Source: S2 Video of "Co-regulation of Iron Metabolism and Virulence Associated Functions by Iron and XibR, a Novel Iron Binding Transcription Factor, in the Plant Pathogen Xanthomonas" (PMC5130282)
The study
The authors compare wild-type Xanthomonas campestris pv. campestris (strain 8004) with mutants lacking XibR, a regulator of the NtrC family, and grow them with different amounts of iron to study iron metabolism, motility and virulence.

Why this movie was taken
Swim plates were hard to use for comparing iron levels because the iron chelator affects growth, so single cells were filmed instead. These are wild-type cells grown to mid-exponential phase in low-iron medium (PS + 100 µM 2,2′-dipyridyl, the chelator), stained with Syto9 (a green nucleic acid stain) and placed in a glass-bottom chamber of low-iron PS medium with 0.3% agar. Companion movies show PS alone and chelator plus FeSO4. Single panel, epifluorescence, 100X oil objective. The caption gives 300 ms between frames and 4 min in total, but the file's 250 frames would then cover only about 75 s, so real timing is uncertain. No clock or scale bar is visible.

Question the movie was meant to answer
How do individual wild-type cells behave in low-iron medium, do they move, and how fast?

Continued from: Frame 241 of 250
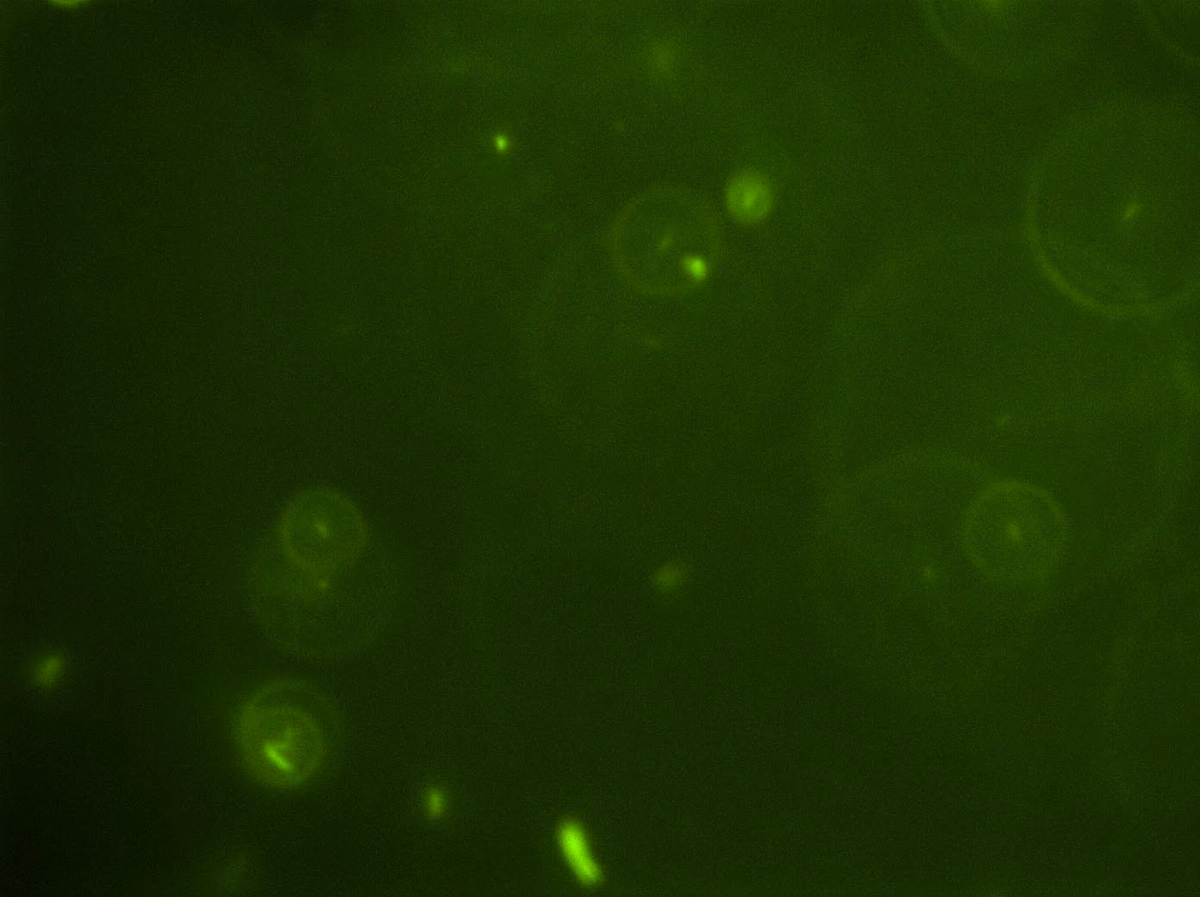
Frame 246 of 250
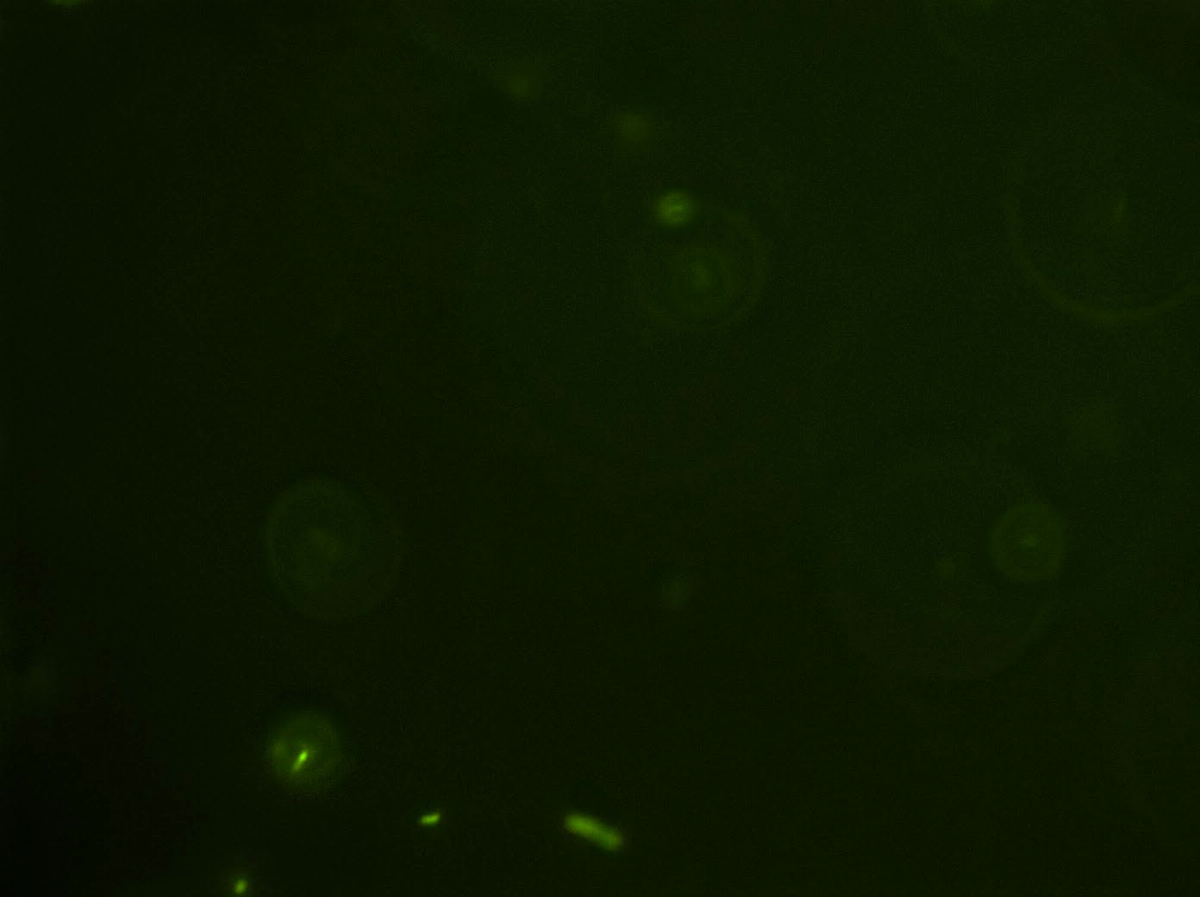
The cells still show no sustained flagella-driven run. One upper central cell slides about two to three body lengths in the first two frames, then almost stops for the next three. At 300 ms per frame that is roughly four lengths per second, similar to the burst just after frame 214. Its close neighbour barely moves sideways, so a flow shared by both fits poorly. A chance run of thermal steps with a longer true interval is probable, but a brief, weak flagellar push remains possible.

That neighbour leaves focus with a widening ring, while a cell near the top fades from a sharp spot to ringless haze. Their opposite depth movements again suit independent diffusion. A cell at the lower edge sharpens close to where it was haze, so it came into focus rather than swimming in.

The long rod tips past vertical, swings back and ends nearly flat, less than half its length from where it began. Strong dimming affects the whole field.

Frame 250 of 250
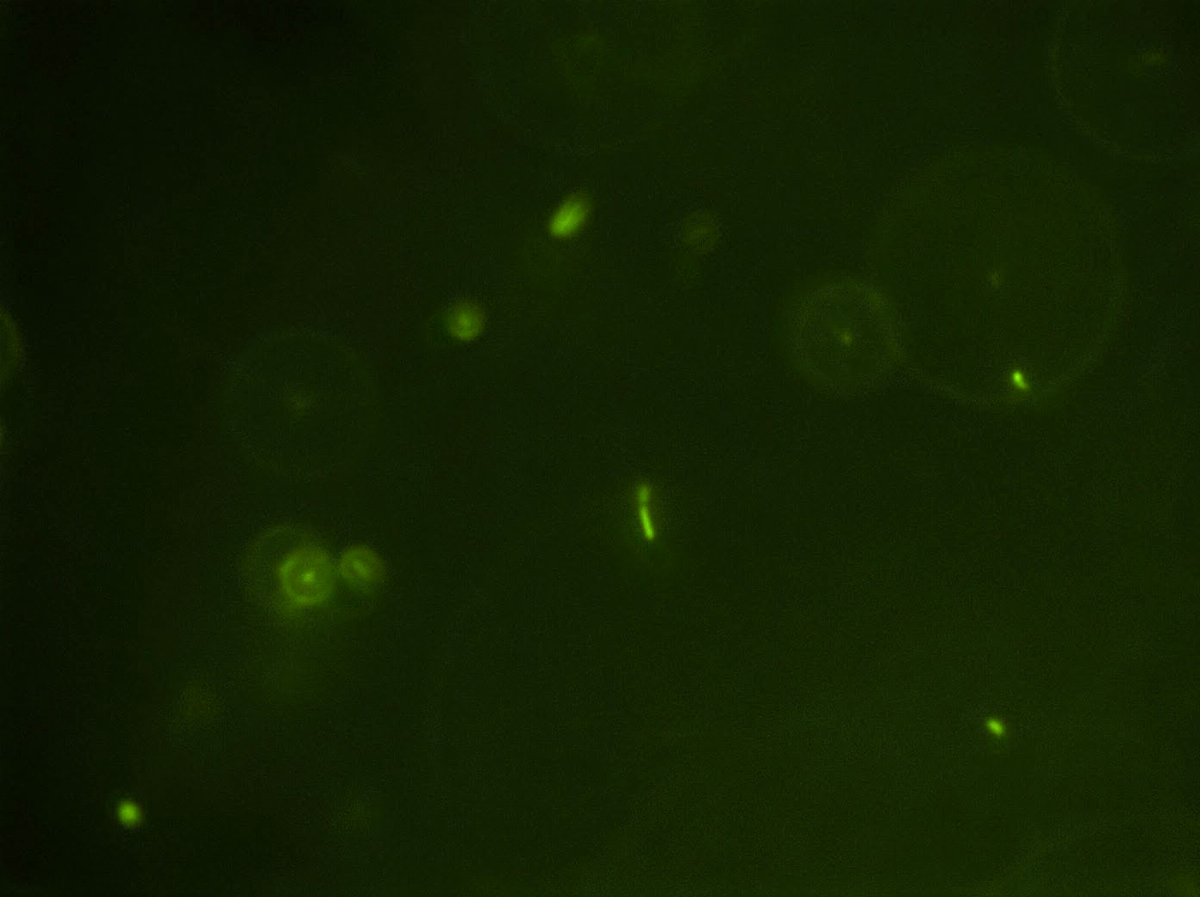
The cells diffuse without swimming up to the last frames, but nearly all of them change position together in a single interval, between frames 248 and 249. Simultaneous flagellar bursts are unlikely, because defocused cells relocate too and only short steps follow. A break in the recording, a moved field or a brief flow is more plausible, so this jump should not be read as speed. Most identities are lost across it.

Before the break, the lower-left rod turns through a wide angle and the small rod pivots while shifting about one body length or less. Afterwards, two overlapping defocused cells separate, while most others again shift about one length or less. A long rod with two unequal, hinged segments is probably the earlier dividing pair, now sharply resolved.

Overall, these wild-type cells show no sustained swimming in low iron. Whether flagella are absent or inactive, and whether iron is responsible, needs flagellar staining and the companion movies.

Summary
*Xanthomonas* cells usually swim by turning a single polar flagellum with an ion-driven motor. Iron could affect this through energy supply or through regulators such as XibR. In this low-iron gel, the cells stayed dispersed and were moved mainly by thermal collisions. From frame 1 to 248 (about 0–74 s at 300 ms per frame; nearly 4 min if the stated duration is right), traceable cells turned, doubled back and crossed the focal plane in opposite directions, most clearly by frame 214 (64 s). Taken together, their steps behave like a random walk: a typical step is half a body length per frame, successive steps are unrelated in direction, and squared displacement grows nearly in proportion to time. One cell drifted about twelve body lengths between frames 54 and 76 (16–23 s), then turned back. A long rod, probably a dividing pair, turned repeatedly while travelling little, and its slow drift of about one rod length by frame 232 (69 s) weakened my early tether idea. Two other cells made short bursts at frames 214–217 (64–65 s) and 241–243 (72–73 s), then stalled. Nearly all cells changed position together between frames 248 and 249, without one common shift, probably through a recording break or flow. Dimming affected cells and background alike, so it does not show cell damage.

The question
Partly. The traceable wild-type cells move, but mainly by diffusion and perhaps weak drift, with no sustained swimming. Net speeds were mostly below one body length per second at 300 ms per frame; the longest drift averaged just under two, and the bursts reached about four. With no scale bar and uncertain timing, these are rough estimates, about threefold lower if the movie lasts 4 min. Fast swimmers passing through focus for a single frame could be missed, but nearly every sharp cell has a counterpart nearby in a neighbouring frame. The companion movies, in PS alone and with chelator plus FeSO4, look much the same: most cells make random, uncorrelated steps, with rare persistent drift. The near absence of swimming here therefore cannot be put down to low iron. Shared conditions such as the gel, the stain, the illumination or the state of the cells could each stop swimming, and flagella are invisible in all three.

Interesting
1. Unequal, hinged segments. The long rod's segments (frames 113, 214 and 250) could be joined unequal daughters, perhaps with delayed separation. A joined pair is fairly likely; true inequality is less certain because of tilt, and identity across the final jump is only probable. Membrane and DNA stains, with time-lapse growth in low and restored iron, would test this.

2. Contact without lasting adhesion. Lower-left cells met and separated (by frames 177 and 190), so adhesion may be weak here. Confidence is low: few encounters, and some cells merely overlap at different depths. Three-dimensional tracking and aggregation assays across iron levels and adhesin mutants would help.

3. Short bursts and one long drift. The drift at frames 54–76 and the bursts at 214–217 and 241–243 could be weak flagellar pushes, since neighbours did not share them, though chance runs or local drift are more likely: in no tracked cell did four large steps in a row point the same way, and one cell in plain PS drifted similarly. Fast imaging with tracer beads, flagellar staining, and non-flagellated or motor-deficient mutants would separate these, ideally with iron added back during filming.

